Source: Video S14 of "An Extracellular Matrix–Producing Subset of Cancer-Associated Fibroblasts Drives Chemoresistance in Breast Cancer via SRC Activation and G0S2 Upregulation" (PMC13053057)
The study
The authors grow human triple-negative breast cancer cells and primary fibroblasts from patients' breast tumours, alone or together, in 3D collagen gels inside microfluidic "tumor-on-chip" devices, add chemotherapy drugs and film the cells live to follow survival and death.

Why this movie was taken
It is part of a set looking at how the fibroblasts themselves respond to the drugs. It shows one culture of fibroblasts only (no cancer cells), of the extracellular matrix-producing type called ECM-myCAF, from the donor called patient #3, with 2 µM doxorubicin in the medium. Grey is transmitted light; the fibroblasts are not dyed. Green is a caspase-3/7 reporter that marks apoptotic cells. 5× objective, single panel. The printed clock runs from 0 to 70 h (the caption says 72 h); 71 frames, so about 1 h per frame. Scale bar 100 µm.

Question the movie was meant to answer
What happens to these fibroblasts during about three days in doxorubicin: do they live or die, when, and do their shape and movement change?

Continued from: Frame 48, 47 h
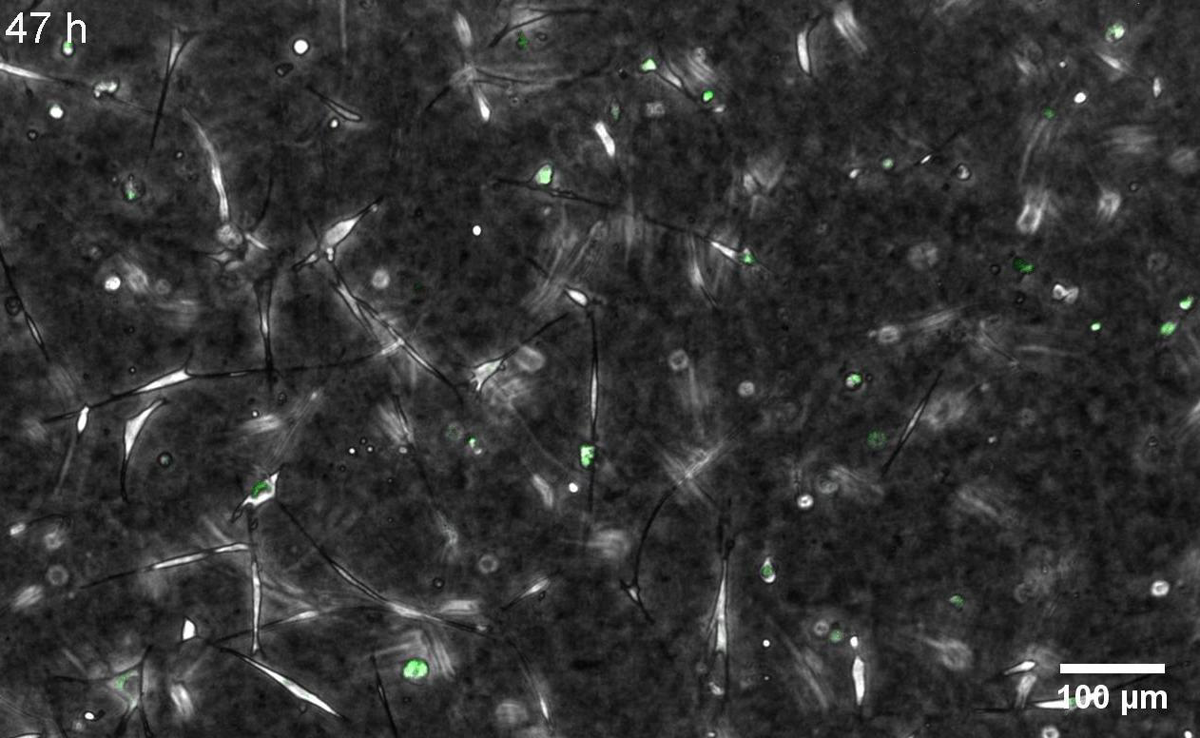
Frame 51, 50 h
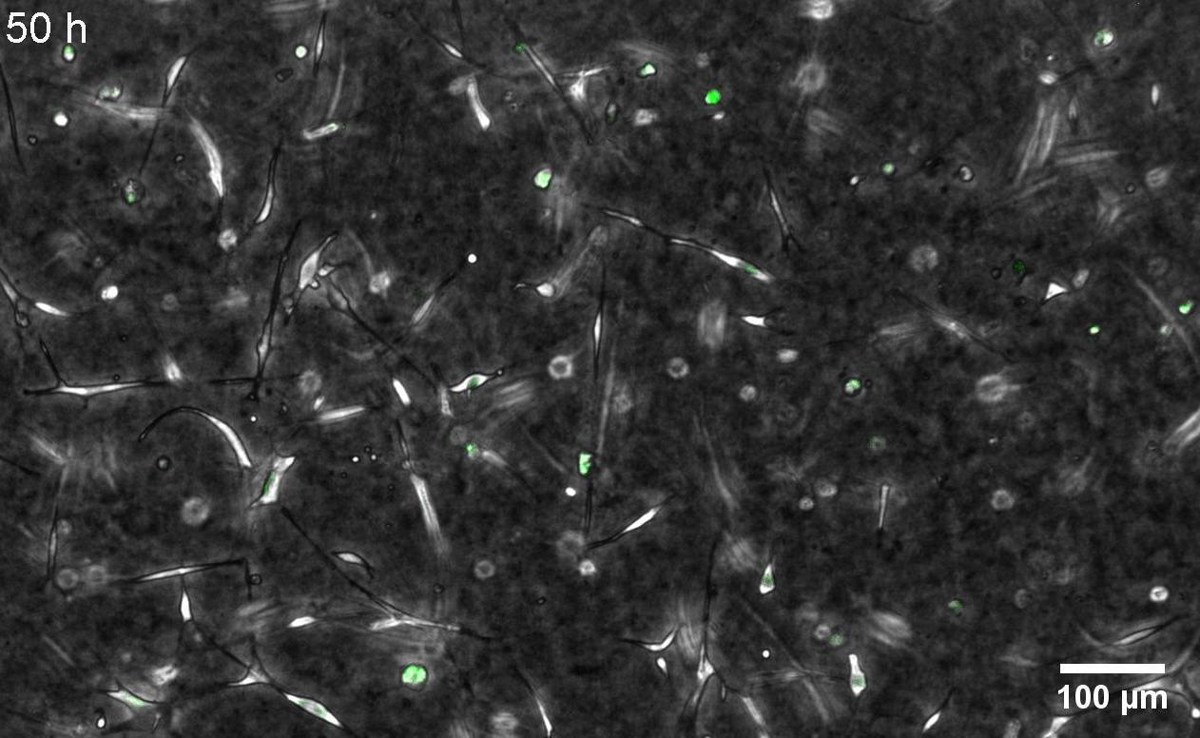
Several caspase-3/7-labelled ECM-myCAFs are spread and moving, so reporter signal alone does not mean a cell is about to die. Near the centre, the cell labelled at 45 to 46 h and pale at 47 h rounds up with signal at 48 to 49 h, then puts out two tapering processes at 50 h with the label still inside. Right of the top centre, the cell that gained its signal above centre at 42 h keeps migrating as a spindle, the label in its leading part. Left of centre, the persistent patch narrows as its short, blunt cell elongates. Signal is strongest when these cells are compact and weakest when they stretch, so part of its rise and fall may be thickness or focus. Sublethal caspase activity would fit, as engineered cells can survive it (PMC9942801); so would engulfed apoptotic debris, which fibroblasts elsewhere can take up (PMC5712531).

Other signals look more like death: near the top, the small labelled body carried there earlier becomes a bright, rounded sphere, and an elongated lower-right cell turns positive from 48 h and thickens.

Unlabelled neighbours remain vigorous: the crescent cell arches and migrates along its curve to reach the patch-bearing cell.

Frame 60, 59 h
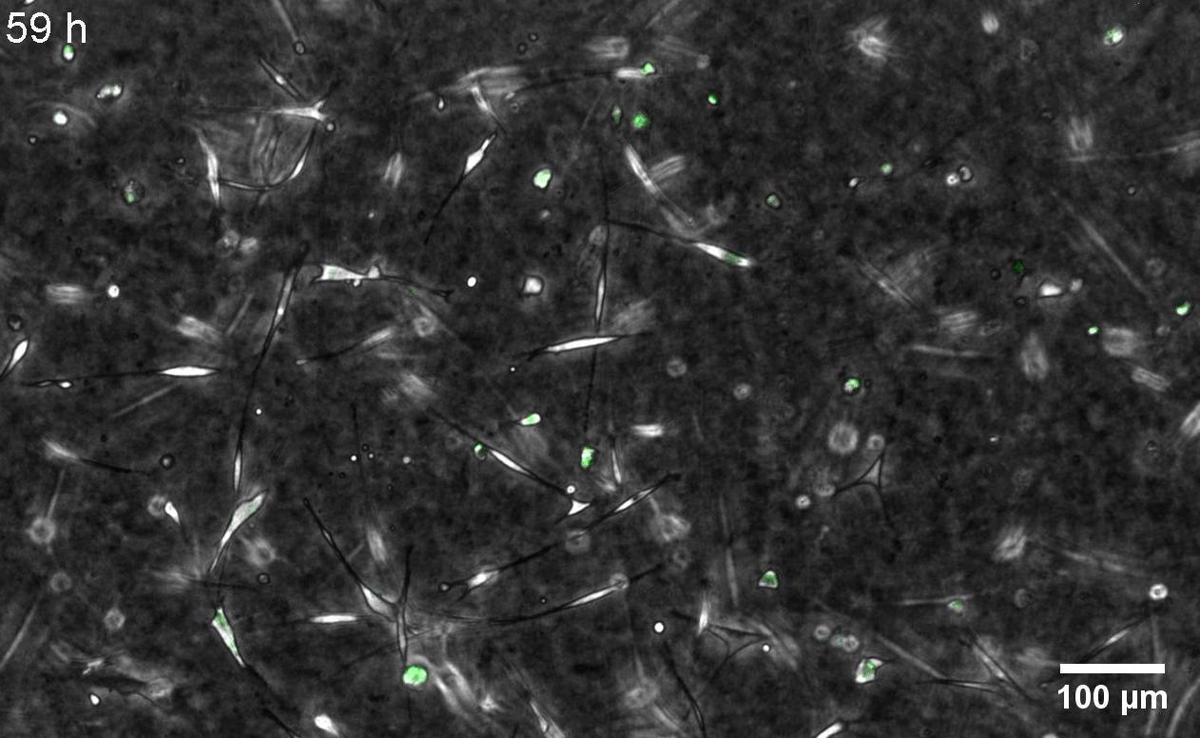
By 59 h caspase-3/7 deaths still strike single ECM-myCAFs, yet several labelled fibroblasts stay spread and motile. Left of centre, the cell with the persistent patch grows from a blunt body into a long, broad spindle while its label disperses and nearly vanishes between 52 and 59 h. Digestion of engulfed debris, recovery from sublethal caspase activity, or thinning of the signal as the cell stretches would fit; progressive death no longer does. A lower-left spindle migrates tens of micrometres while labelled, and the one right of the top centre also stays extended with its label inside.

Other cells do collapse. Right of the upper centre, a spindle at 50 h is replaced by a compact labelled body at 51 h and a dim remnant by 56 to 59 h. Below centre, a pale rounded body already present at 50 h is positive only at 52 h and a smaller ghost afterwards, probably a rupture caught in one frame. Near the top, a rounded body turns positive at 56 h and brightens. A labelled teardrop near the centre is new at 58 h.

Unlabelled survivors remain slender and motile, repeatedly contacting a labelled remnant near the centre, with no general senescent flattening.

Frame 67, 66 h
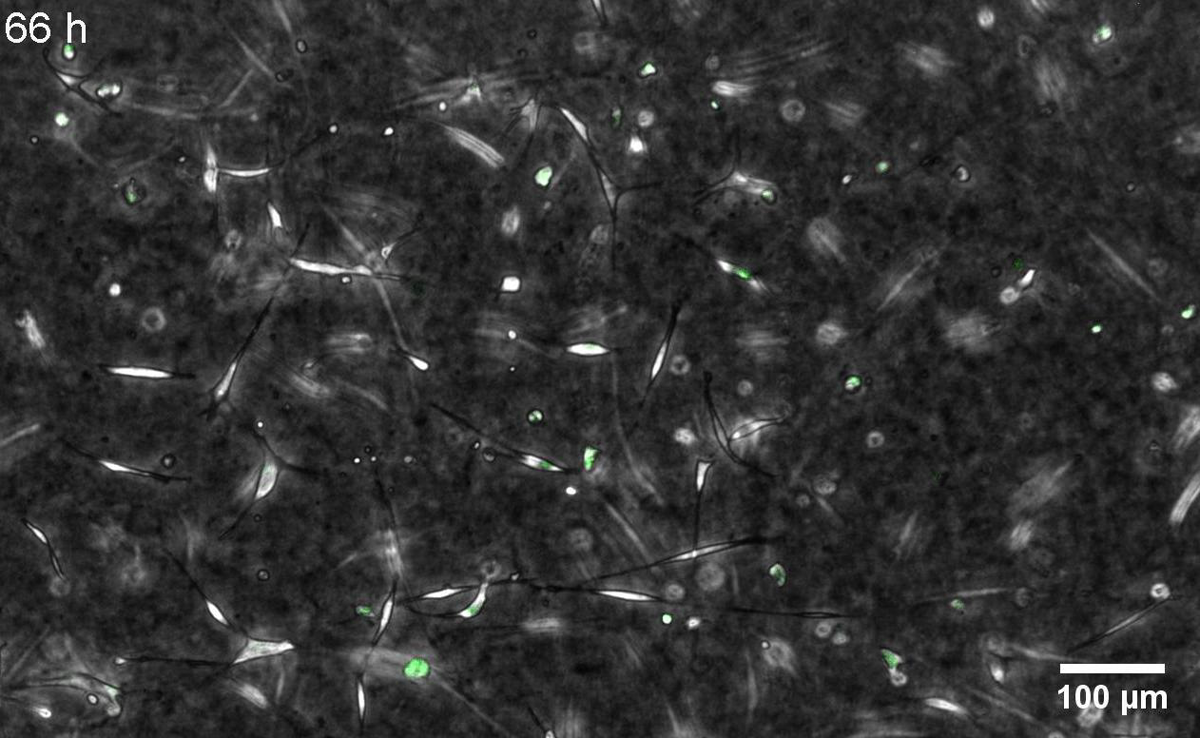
Caspase-labelled ECM-myCAFs continue to part into survivors and casualties, and most fibroblasts in focus remain mobile. The labelled lower-left spindle shortens to a compact body at 60 h, puts out several arms by 62 h, draws in again at 64 h, then spreads into a triangular cell with little visible label by 66 h. If this is the same cell throughout, it tolerates its signal for many hours; the dimming comes as it spreads, so the label may be thinned out rather than cleared. The earlier patch-bearing cell also stays spread.

Other cells decline. Near the top, the rounded body labelled since 56 h peaks at 63 h and is an unlabelled, bright-rimmed ghost at 64 h, a rupture-like loss within one hour. The central teardrop becomes a small, ringed remnant, and the thick lower-right cell is reduced to a fragment. Above them, a slender spindle gains faint signal at 60 h and shortens, but keeps a lens shape, so its fate is open. Near the bright lower sphere, a short unlabelled cell shrinks and gains speckled signal at 65 to 66 h, perhaps a new death.

Survivors still form long, slender processes, without general enlargement or slowing.

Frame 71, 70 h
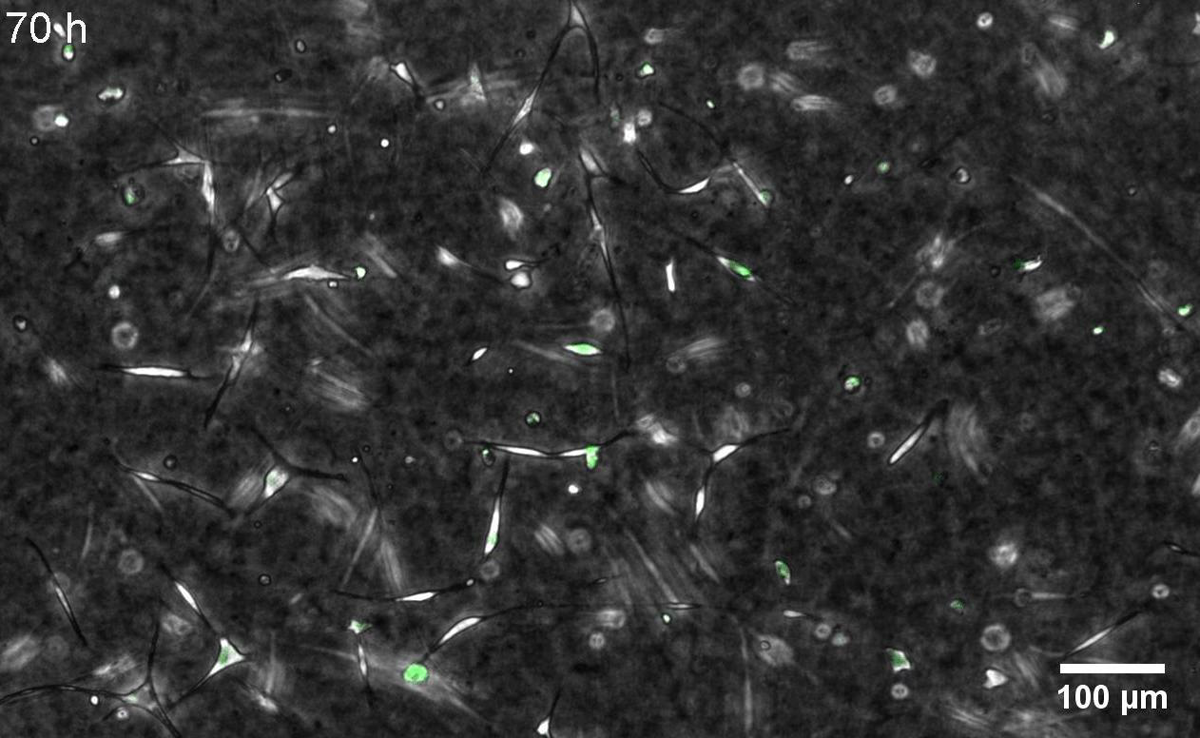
At 70 h most in-focus ECM-myCAFs are alive, slender and motile, while caspase-3/7 signal still builds in individual cells. The central lens-shaped cell, faintly positive since 60 h, brightens from 67 h without rounding up. It could be slowly committing to apoptosis or be another cell that lives with its signal. Below it, a curved labelled cell straightens and migrates some 65 µm in four hours with its signal inside.

The lower-left cell elongates, then shortens at 69 h and is clearly labelled again at 70 h, while still spread, so its signal had been thinned or out of focus rather than cleared. A central spindle loses its own patch by 68 h as it reaches a labelled remnant, then extends past it, consistent with touching or handling debris.

Over about three days, deaths are scattered and asynchronous, with no general loss of motility or senescent flattening. Untreated ECM-myCAFs from the same donor reach a similar number of labelled bodies in a companion movie, so doxorubicin adds little visible death here. They do keep more of their dark, branched processes, and few of their spread cells carry signal, so the drug may leave these survivors simpler in shape and stressed. Arrest without shape change remains possible.

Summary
ECM-myCAFs live by gripping and pulling collagen, and most cells in focus kept doing so in doxorubicin. At 0 h they formed a branched network; a dozen or more already carried caspase-3/7 signal, probably from isolation and embedding. Few new deaths appeared until about 12–14 h, when one central cell became positive and shrank. From 15–17 h deaths became more frequent, mostly from 19 to 30 h, and continued singly to 70 h. Typically a cell withdrew its processes and became compact and bright, sometimes for hours without label; then signal rose as it swelled and lost refraction, probably through membrane failure, leaving a remnant or pale ghost. Survivors extended, retracted and migrated throughout. A second group carried signal while spread and moving: one lower-left cell at 24–31 h that then lost it, a spindle left of centre from 29 h, and several more after 42 h. The network thinned on both sides, by roughly 40% in process length, and the remaining cells were mostly slender, with fewer branches.

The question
These fibroblasts mostly live. Spread cells remain at 70 h, and the share of visible structure that changes each hour stays near 0.4 throughout, so motility shows no clear slowing. A minority die asynchronously, mostly after about 15 h, with no single wave. Comparison with companion movies (one culture each) helps attribute this. Untreated cells from the same donor show as many labelled bodies (about 22 against 15 at 24–29 h, 27 against 23 after 60 h), so little of the death need be due to doxorubicin. In the same drug, donor #2 is almost entirely rounded and motionless by about 36 h, so the drug can kill such cells and patient #3 resists it. What differs more from the untreated culture is shape: area covered by dark processes falls by more than half here but recovers to its starting level without drug, although process length and branching also decline somewhat untreated. The exact surviving fraction stays unknown: cells change depth, label can vanish within an hour, and caspase-independent death is unmarked.

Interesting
First, spread, moving fibroblasts contain caspase-3/7 signal, often an oval the size of a nucleus inside the body. They rise from one or two per frame to about five of some 25 elongated cells after 50 h, but stay at one or two without drug. I am confident that labelled cells move and that at least one lost its signal and respread; the cause is open. Cells can survive executioner-caspase activity (PMC9942801), and fibroblasts can engulf apoptotic cells (PMC5712531). Doxorubicin also fluoresces in nuclei (PMC3645747), though only some cells light up. A drug-only culture without reporter, a caspase inhibitor and confocal imaging with pre-labelled corpses would separate these.

Second, collapse sometimes precedes detectable caspase signal (16–19, 24–27 and 44–47 h), and signal then lasts from one frame (27, 39 and 52 h) to the whole movie: two rounded bodies stay labelled from 0 to 70 h, and a body labelled at 0 h right of centre loses its signal and regains it. In several deaths the brightest signal coincides with lost refraction, so the peak may mark membrane failure as much as caspase onset; that is a guess. Faster imaging with annexin V and a membrane-impermeant DNA dye would test it, and counts of labelled cells are poor counts of deaths.

Third, the network simplifies, yet the two long-labelled bodies barely shift, suggesting little net gel contraction here. Cells may lose stable adhesions or contacts while still crawling. This is tentative; bead-based traction, z-stacks and replicate cultures would test it.

